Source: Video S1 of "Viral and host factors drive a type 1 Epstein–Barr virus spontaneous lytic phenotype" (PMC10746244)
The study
The authors characterise new EBV-infected Burkitt lymphoma cell lines grown from patient tumours, and ask which viral and host factors affect whether the virus is latent or in its lytic (productive) cycle. BL720 is one of these human B-cell lines and carries a type 1 EBV strain. Some cells in the culture show the viral glycoprotein gp350 on their surface, used as a marker of the lytic cycle.

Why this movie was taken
To follow cells after sorting. BL720 cells were stained with a fluorescent anti-gp350 antibody, sorted by flow cytometry, and seeded on a silicone microcell array (described as 250 µm) in a glass-bottom dish. This movie shows the gp350-positive sorted cells; gp350-negative cells were filmed separately. The view is a single greyscale image, apparently transmitted light, with no fluorescence shown. Each field was chosen around one well of the array; parts of neighbouring wells are also visible. Images were taken every 30 min for 96 h. No clock or scale bar is printed.

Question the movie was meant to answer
What happens to gp350-positive cells over four days in culture: do they divide, die, or do neither?

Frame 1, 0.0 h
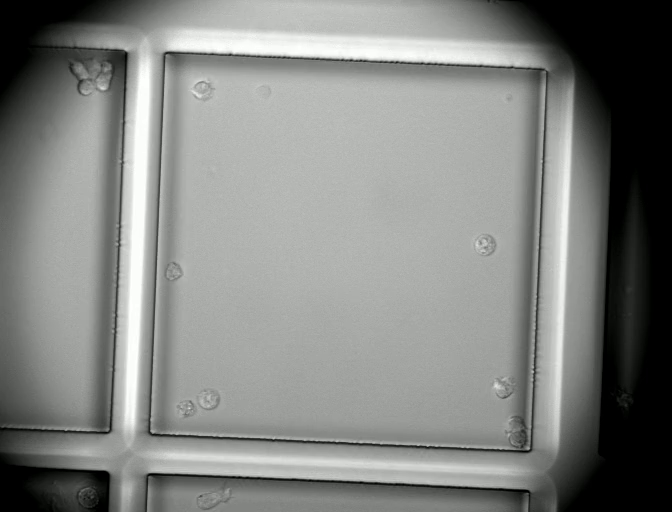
These are human Burkitt lymphoma B cells carrying EBV. In most cells of such lines the virus stays latent: its genome persists as a nuclear episome, few viral genes are expressed, and the MYC-driven host cell keeps dividing. A minority switch to the lytic cycle. From other work, the viral activators Zta and Rta start this programme, viral DNA is amplified, and late genes such as gp350, the envelope protein that binds CD21 on B cells, follow; blocking viral DNA replication lowers surface gp350 (PMC11563402). Lytic proteins also tend to arrest the cell cycle and shut off host gene expression. Surface gp350 therefore suggests a cell far into the lytic cycle, though it does not prove that it will release virus or die. The wells keep small groups together so that their fates can be followed.

At the start, the central well holds about eight cells, alone or in pairs, and they already differ. Some are round, smooth-edged and granular inside, as expected of intact suspended lymphocytes; others are smaller, with rough or angular outlines, perhaps from membrane ruffling, sorting stress or early injury. A faint, nearly featureless disc near the upper-left cell could be a ghost of a dead cell. In the neighbouring left well, about five cells already touch one another near the top wall, two of them stretched out, so later counts there start from a group. A cell in the well below is elongated, suggesting an active cytoskeleton. One frame cannot show division or death.

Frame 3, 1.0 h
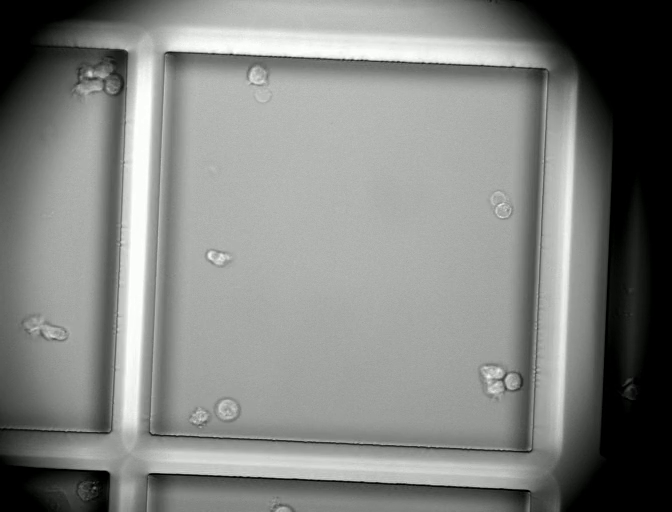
Many of these gp350-positive cells are still alive enough to crawl and stick together. The upper-left cell and the one beside the left wall each travelled two to three cell diameters while the pale disc stayed put. This argues for actin-driven migration rather than bulk drift, and fits the earlier guess that the disc is a ghost. The wall cell also became elongated, and the upper-left cell trails short projections, now touching the ghost. Near the lower-right corner, the single cell and the pair joined into a cluster of three within half an hour, with no sign of division. In other B-cell lines such clustering uses LFA-1 and ICAM-1, probably here too.

One cell seems to be failing. The round, granular cell by the right wall became a smaller compact body joined to a clear sphere within 30 min, and stayed so. Daughter cells should look alike, so this is probably a large membrane bleb on a dying cell, although an arriving ghost is possible.

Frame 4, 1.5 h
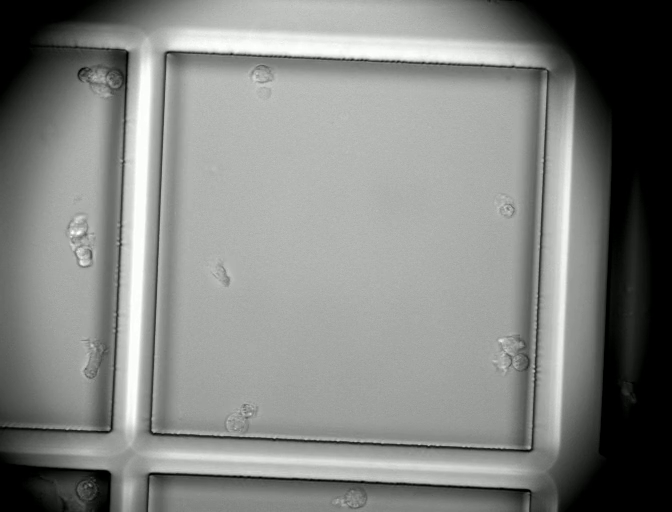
These gp350-positive cells keep migrating and adhering, so lytic-antigen expression has not yet shut down their cytoskeleton. The cell near the left wall moved about one cell length and stretched out, with its ragged end on the side it came from. A cell in the well below, apparently the one glimpsed earlier, travelled about three diameters and also has a tail behind it. Such trailing ends resemble the uropods of crawling lymphocytes, where myosin contraction pulls the rear forward. Near the lower-left corner, the small ruffled cell apparently passed to the other side of its large round neighbour and now touches it. The cluster of three moved toward the right wall while staying together, which supports real adhesion.

By the right wall, the compact body remains, but its partner sphere has become fainter and uneven. That fits continuing membrane failure, although a focus shift may contribute. No division is visible.

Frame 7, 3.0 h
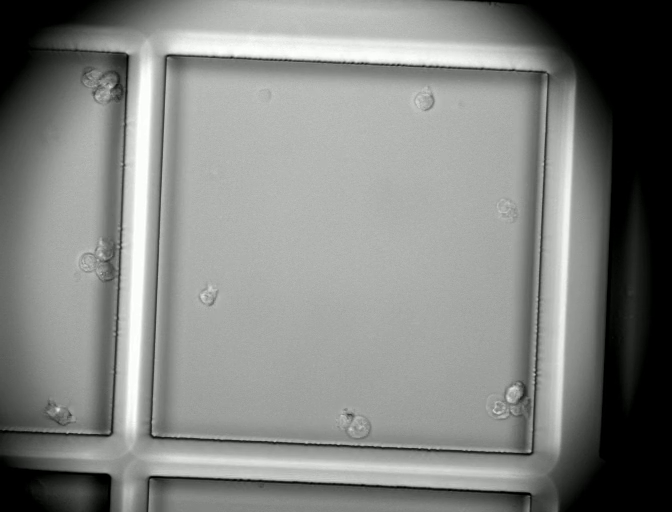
Migration is now fast in some gp350-positive cells, so late lytic-antigen expression still coexists with a working actomyosin cortex. The upper-left cell left the pale disc and travelled roughly eight cell diameters, covering most of that distance by 2.5 h and then slowing with a projection still extended. The disc stayed behind and faded, strengthening the ghost reading. The cell near the left wall went up to the wall and rounded, then stretched and turned back down, ending close to where it began. Its brief rounding reflects shape cycling during crawling rather than mitosis, since no daughters appeared.

Adhesion is firm but fluid. The lower pair moved about five diameters together while the small cell repeatedly changed sides, and the cluster of three rearranged as it shifted into the corner. Either partner could be doing the pulling.

Two cells are failing. At the right wall, the cell stayed in place and its compact body lost its sharp outline, so its membrane is probably no longer holding in its contents. In the corner cluster, one member was round and granular at 2.5 h and by 3.0 h is a wide, pale, smooth sac around a small dense core. The plasma membrane has probably ballooned away from a shrinking nucleus and cytoplasm, as happens when a cell loses volume control. No cell divided.

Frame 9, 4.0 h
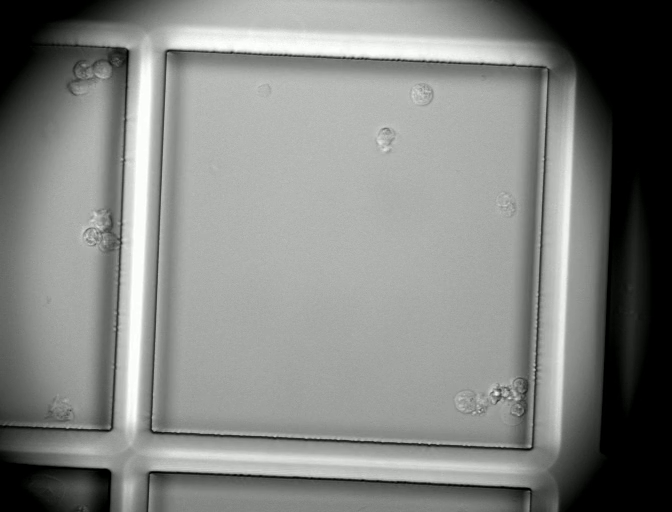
The gp350-positive cells' fates are now diverging, with two probable deaths of different form in the cluster by the lower-right corner. Within 30 min a second member gave way to several small, sharply outlined spheres of unequal size, still there at 4.0 h. Division would give two similar daughters, so this looks like apoptotic blebbing and fragmentation, in which caspase-activated ROCK1 typically drives cortical contraction. The member that ballooned by 3.0 h is now a large, faint sphere around a dark core, which fits membrane failure instead. What triggered either death, virus or sorting stress, cannot be told. The lower pair travelled over and joined this group.

Meanwhile the cell from the left side covered about seven diameters by 3.5 h and roughly six more by 4.0 h, its fastest run yet. The upper cell did the opposite: it retracted its projection, stopped, and became a broader, smooth, granular disc. Early swelling before lysis and mitotic rounding are both possible; daughters or fading would decide. The right-wall cell stays put as a soft granular remnant, which supports its death. No division is visible.

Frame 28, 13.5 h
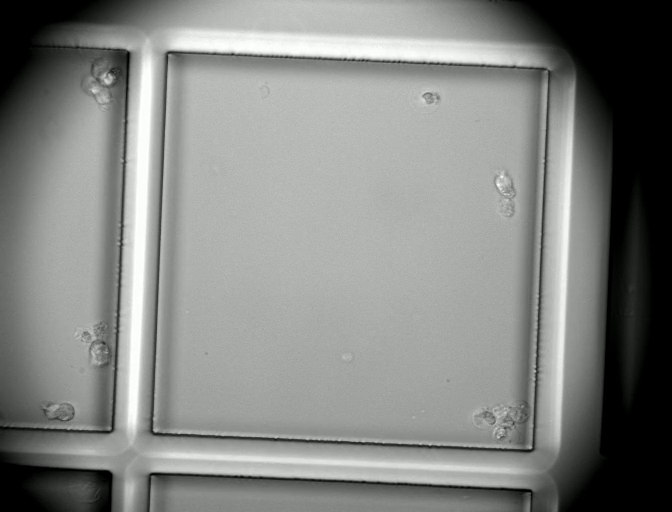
The upper gp350-positive cell has died, which settles the earlier question. Its membrane ballooned to about 1.7 times the cell's width by 6.0 h while the contents shrank to a small dark body inside it, and no daughters appeared. Swelling around a condensed core fits membrane failure with a shrunken nucleus rather than mitosis, though whether lytic infection caused it cannot be told.

Its fast-moving neighbour reached the right-wall remnant by 5.0 h and has stayed since, stretching and changing sides. It has probably traded free migration for adhesion to the dead cell; nothing shows engulfment.

In the neighbouring left well, two members of the trio beside the wall probably died in the same way: the one against the wall gained a wide, pale rim by 5.5-6.5 h, and the other turned bright and lumpy by 7.0 h, then showed a similar rim around a dense core by 8.5 h. The group later travelled about four to five diameters, mostly after 9 h, with its only ragged-edged, still protrusive cell in front by 12 h, suggesting that this living cell tows two corpses.

The lower-right cluster only rearranged. No division is visible.

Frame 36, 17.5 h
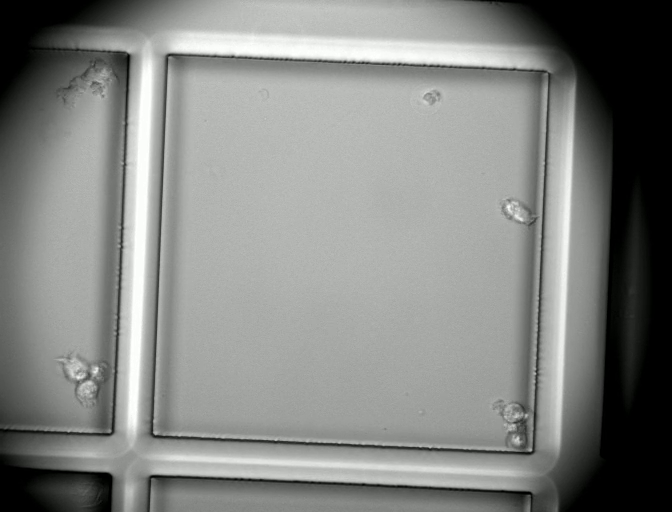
The surviving gp350-positive cells are still motile and adhesive at 17.5 h, and they increasingly gather with other cells and debris. In the left well, the cell towing the two corpses came down about two diameters and met the lone tailed cell near the bottom by 14.5 h; that cell had barely moved. The joined cluster then kept rearranging and now shows two large ruffled cells with smaller bodies, so this gain came from migration, not division.

By the right wall, the crawling cell contracted between 14.0 and 15.0 h, stayed bright and mostly rounded through 16.0 h, then put out projections again and elongated without producing daughters. This fits cortical contraction and re-spreading better than a completed mitosis. The dead remnant is no longer distinct: the cell may be covering it, may have broken it up, or may have engulfed it, and transmitted light cannot tell which.

The lower-right cluster drew in its outlying member by 16.0 h, then lined up along the wall, probably by adhesion and contraction, though overlap prevents a reliable count. The upper corpse stayed as a condensed body within a faint rim, which supports its death.

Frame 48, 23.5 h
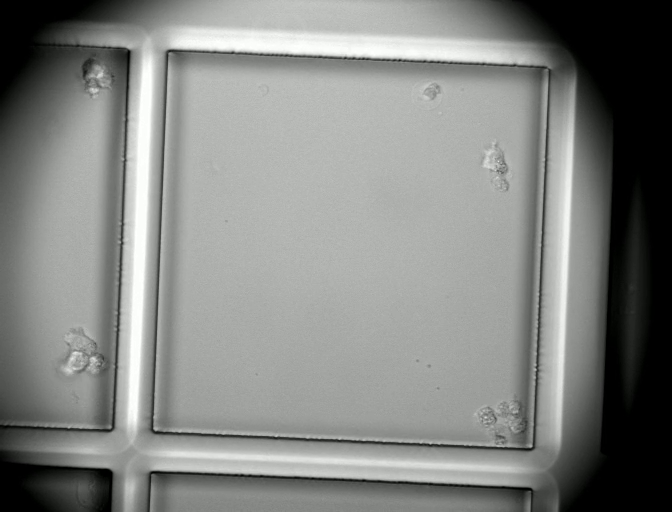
The migrating gp350-positive cell by the right wall is still alive and now appears to be dragging a corpse. Having stayed near the wall through 19.5 h, by 20.0 h it had beside it a pale, granular, two-lobed body, which then shifted around its surface. Between 22.5 and 23.5 h, the cell crawled two to three diameters away from the wall with this body trailing behind. The body has the size and look of the earlier dead remnant, so adhesion and covering now look likelier than complete engulfment. Its pallor and smaller size argue against a daughter cell, though a fragment shed by the living cell is possible.

The lower-right cluster loosened, exposing at least five small, rounded, granular bodies by 23.5 h. Weakened adhesion and further death could explain this; earlier overlap prevents reading the larger count as division. In the left well, both groups keep rearranging, with ruffled cells still active. The upper corpse remains unchanged. No division can be confirmed.

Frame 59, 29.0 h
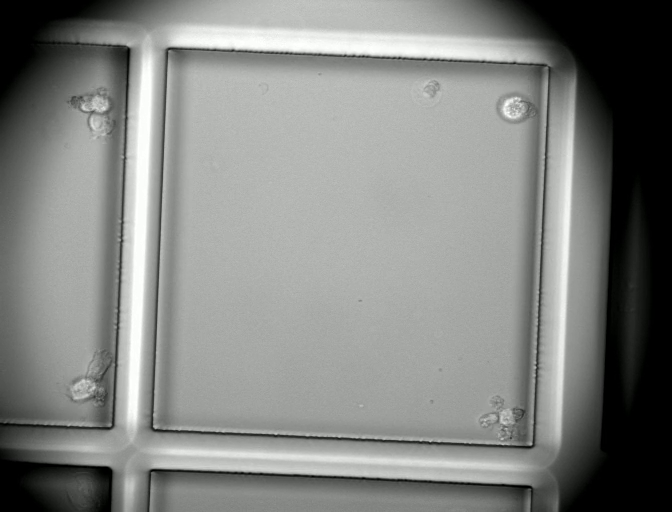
The gp350-positive cell by the right wall has changed from crawling to rounded and enlarged, so it may be entering mitosis or nearing its own end. It carried its probable corpse up to the corner by 26.0 h, rounded briefly at 27.0 h, ruffled again at 27.5 h, and from 28.0 h has been a smooth sphere. By 29.0 h it is a broad, bright, granular disc with a small two-lobed body still at its edge, probably the corpse. The upper cell also broadened before it died, but there a pale margin separated from a shrinking core, which is not seen here. Mitotic rounding is therefore a reasonable guess; collapse, daughters or re-spreading would decide.

In the left well, the lower group moved down two to three diameters, mostly by 25.5 h. It holds two living cells, seen apart at 28.5 h; one is now stretched toward the wall beside its rounded partner, showing that its cytoskeleton still works. The upper group opened into rounded cells plus a ragged body, no more than the five cells seen at the start, so nothing here indicates division. The lower-right cluster tightened, then reopened with granular bodies around a smoother centre, perhaps a surviving cell holding remnants. The upper corpse is unchanged.

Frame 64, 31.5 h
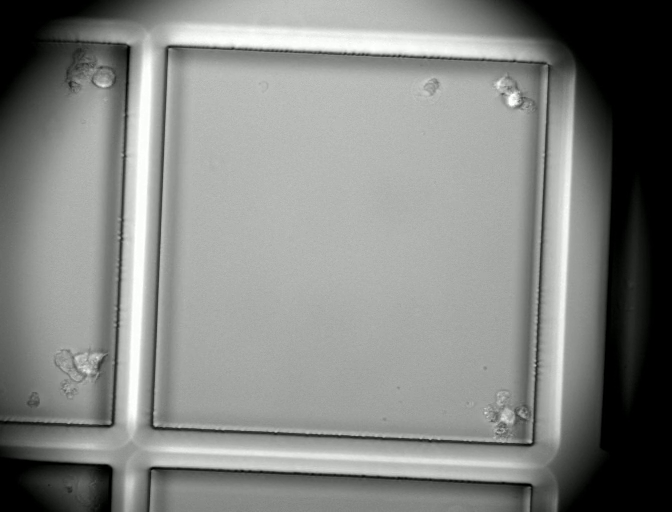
The rounded gp350-positive cell near the upper-right corner has almost certainly divided, the first clear division here. It was a single sphere at 29.0 h; by 29.5 h two cells lay in its place, and at 30.0 h they are of similar size with the corpse still attached beside them. Both then crawled: one stretched while its partner stayed compact, and by 31.5 h two bright cells and a separate ragged corpse are visible. No other cell was seen crossing the well, and the corpse accounts for the third body. About an hour of stable rounding before the split fits mitosis. Surface gp350 therefore did not commit this cell to arrest or immediate death: it may have had an incomplete lytic programme, or have been sorted with bound virus or as a false positive.

In the left well, the two living cells of the lower group repeatedly stretch apart and rejoin. They left a granular remnant behind. The upper group crawled down, then back to the top wall. The lower-right cluster barely changed.

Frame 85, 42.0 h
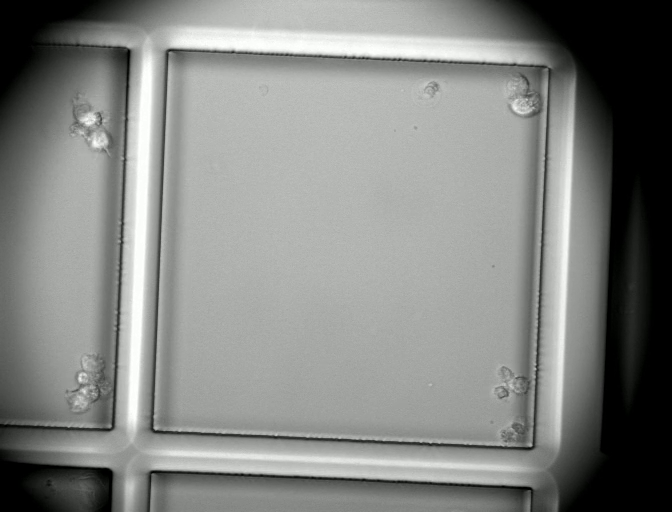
The division near the upper-right corner now looks secure, because both daughters of the gp350-positive cell stayed alive and motile for over ten hours. They put out projections at 35.0 h, lay side by side as similar-sized cells at 37.0 h, and are both large at 42.0 h. Growth after division could explain their size, although flattening would also enlarge them. The lower one's broad, bright outline could be another temporary rounding. Their two-lobed corpse was carried along throughout and still showed between them at 41.5 h; at 42.0 h they cover it.

The lower-right cluster still holds at least one motile cell, as guessed earlier: it repeatedly stretched and contracted, then between 40.0 and 42.0 h three bodies moved up the wall, leaving granular remnants in the corner. Weakened adhesion probably let the remnants detach.

In the left well, the lower group moved down onto its abandoned remnant by 33.0 h and probably collected it. The upper group crawled about two diameters from the top wall. Both contain rounded and ruffled cells, but overlap prevents counting divisions. The upper corpse is unchanged.

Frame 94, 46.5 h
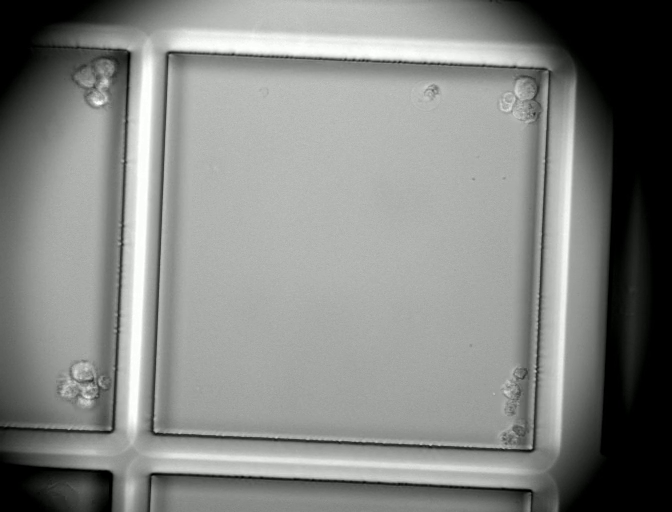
Both daughters of the gp350-positive cell near the upper-right corner survive a further 4.5 h, so the earlier division still looks like a viable one. The lower daughter's broad, bright rounding at 42.0 h was not the start of lysis: both cells shifted around each other until about 45.5 h and persist as large bodies, the lower one more granular than its sister, and no second division followed. The smaller two-lobed body beside them, exposed again from 42.5 h, is the corpse they have been carrying.

In the left well, the upper group crawled back to the top wall, mostly by 43.0 h, and its ragged members then drew in to smoother outlines. The lower group kept extending ruffles and swapping neighbours, so its cytoskeletons remain active. At least five bodies are now visible there, but overlap and collected remnants prevent calling this proliferation.

The lower-right trio moved back toward the corner remnants by 43.5 h, then lined up along the wall without carrying them off, suggesting weak adhesion. The upper corpse is essentially unchanged.

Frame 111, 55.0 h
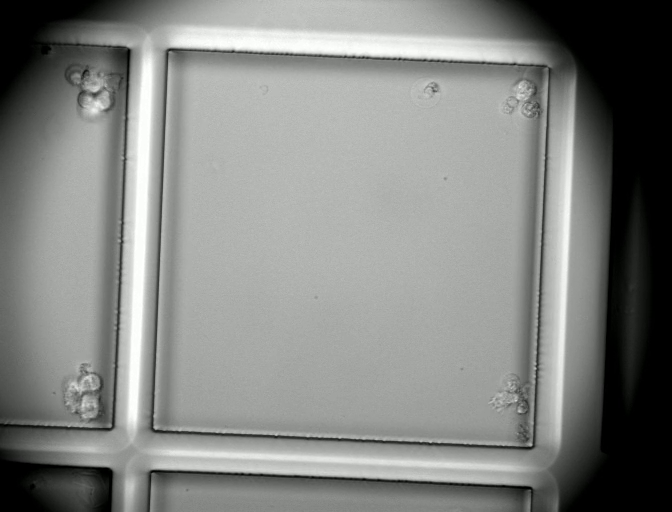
Both daughters of the gp350-positive cell near the upper-right corner now seem to be dying, and almost together. The lower one turned coarsely granular by about 48 h and gained a pale margin by 50.5 h; that sac kept widening through 53.5 h while its core darkened and shrank, and by 55.0 h it is a faint sphere around a small granular body. The upper sister turned granular by 50.0 h, and a clear bulge grew from its top at 50.5-51.0 h and widened into a faint arc by 55.0 h. From about 54 h neither moves. Ballooning around condensing contents matches the upper cell's death and suggests failing membrane and volume control in both. Division thus only postponed death; lytic infection inherited by both daughters is one possible cause, shared local damage another.

The lower-right group rejoined the corner remnants by 51.0 h, then moved back up the wall, leaving only one distinct body behind. It probably collected the other, so adhesion was stronger than I suggested.

In the left well, the lower group climbed until 53.5 h, then returned. The upper group shows about six cells at 54.5 h, against five at the start, a possible division that overlap leaves unproven.

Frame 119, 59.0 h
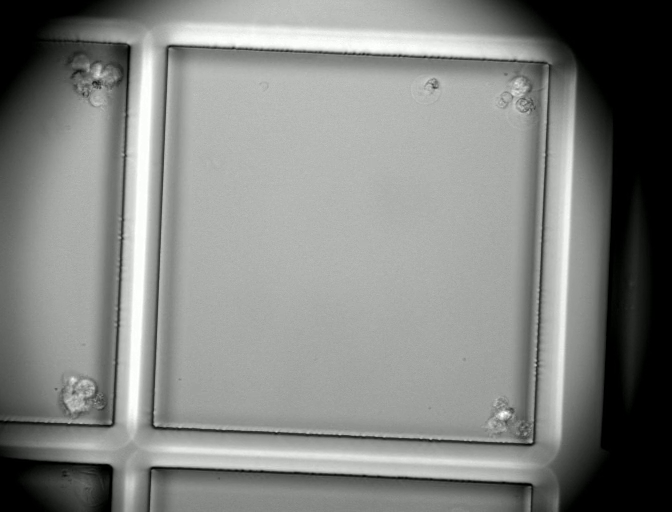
Both daughters of the gp350-positive cell near the upper-right corner now look dead. The lower one's dark, granular core has not re-spread since 55.0 h and sits in a faint, wide rim, matching the upper corpse. Its sister is still a bright, granular body, but it has not moved either, and the faint arc of ballooned membrane remains at its outer side. Simple contraction is now unlikely for either cell; shrunken contents left after membrane failure fit both. The siblings therefore shared their fate within a few hours, although nothing here reports viral activity.

In the left well, the upper group strung out at 55.5 h, then opened by 57.0-58.0 h into about five smooth cells, two of them with tails, and several granular or dark bodies between them. The smooth cells are no more numerous than at the start, but the added remnants raise the total, so some division or arrivals from outside the view are possible. The lower group climbed about two diameters by 56.5 h, then returned.

The lower-right group shifted back down and touches its corner remnant again by 59.0 h, so at least one member remains motile.

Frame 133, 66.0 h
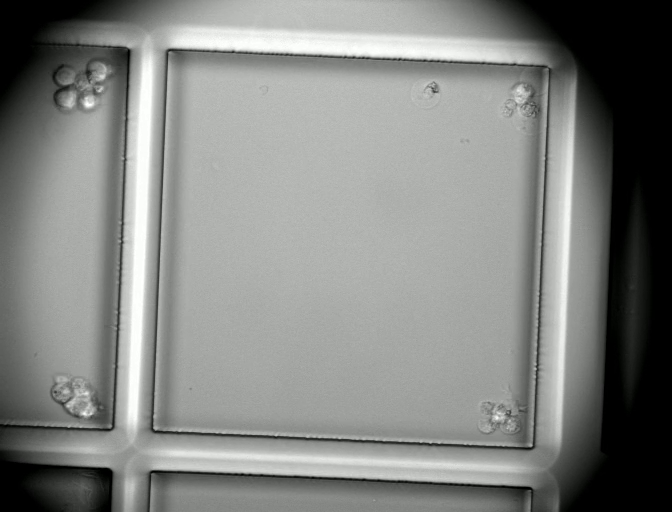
The gp350-positive cells still split into lasting survivors and stable corpses. In the left well, the upper group has at least four smooth, rounded cells around a ragged, granular core. One member stretched out at 61.5 h and was drawn back in by 62.5 h, so the group is adhesive and motile. Intact cells persisting for hours show survival, but with about five cells here at the start, four or more are no sign of division. The lower group climbed about two diameters by 62.5 h and returned by 63.5 h, with no countable gain.

The lower-right group elongated, moved up the wall by 65.0 h, then came back as a rosette of granular bodies around a bright centre. The corner is now empty, so a living member probably pulled the remnant along.

Near the upper-right corner, both dead daughters stay fixed: the lower keeps its fading rim, and the faint arc beside the upper is the old, ballooned membrane. The upper corpse is unchanged.

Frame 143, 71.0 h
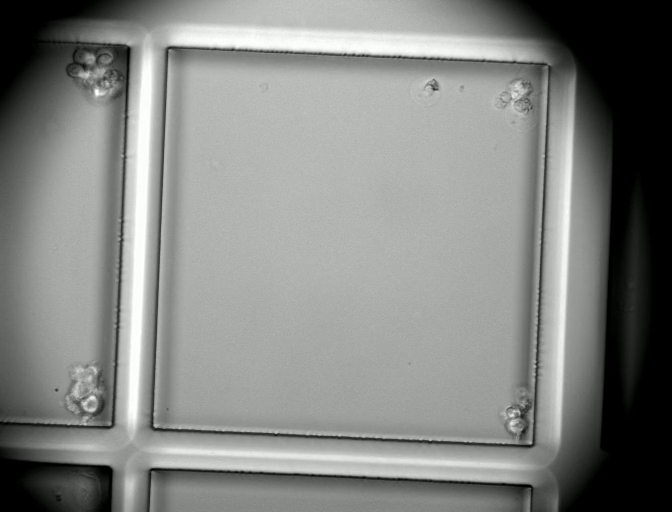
The gp350-positive cells in the left well's upper group look increasingly like a small living clone. They change places around a granular core, one stretches out at 68.5 h and is drawn back by 69.5 h, and about six or seven rounded lobes can be made out at 70.0-70.5 h. With about five cells at the start and dead remnants now held in the centre as well, division is a likely source, but overlap hides any split and cells may have entered from the unseen part of the well. By 71.0 h the group touches the top wall, and its lowest member has a broad, pale margin, either early swelling or a cell lifted out of focus.

The lower group climbed two to three diameters by 69.5 h and was back by 71.0 h, with no countable gain. The lower-right group moved away from the wall, then contracted into the corner, where two smooth, bright bodies suggest that more than one living cell remains.

Near the upper-right corner, both dead daughters stay put, and the membrane ghosts around them are fading. The upper corpse is unchanged.

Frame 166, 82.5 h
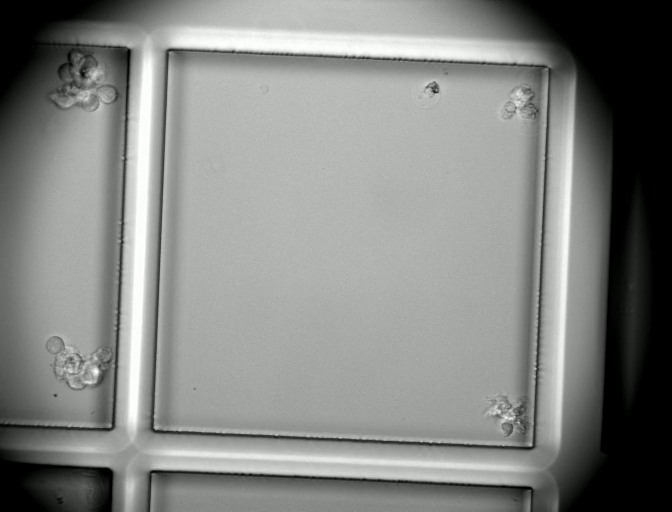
The gp350-positive cells in the left well stay vigorous while those near the upper-right corner remain inert. The left well's upper group formed a rosette of about six smooth cells around a dark, condensed core by 73.0 h, probably a corpse held by adhesion, with another round cell apart in the corner above. By 82.5 h, elongated and rounded members spread over a larger area. The pale margin seen at 71.0 h did not lead to an obvious collapse, which weakens the swelling reading. Continued division is possible, but no split is resolved.

Single cells also pass between the groups. One lay apart beside the upper group at 77.5 h, and a round cell stayed at the top wall when the group moved down at 78.0 h. A tailed cell was crawling halfway down the well at 79.5 h, reached the lower group's neighbourhood by 80.0 h and had joined it by 82.5 h. It probably left the upper group, so local counts change by migration as well as division.

The lower group climbed by 75.0 h, leaving a granular remnant that it met again at 77.5 h and probably collected. The lower-right group contracted around a smooth centre by 80.5 h, then opened with spiky edges, from active protrusion or fragmentation. Near the upper-right corner, both daughters are unchanged corpses.

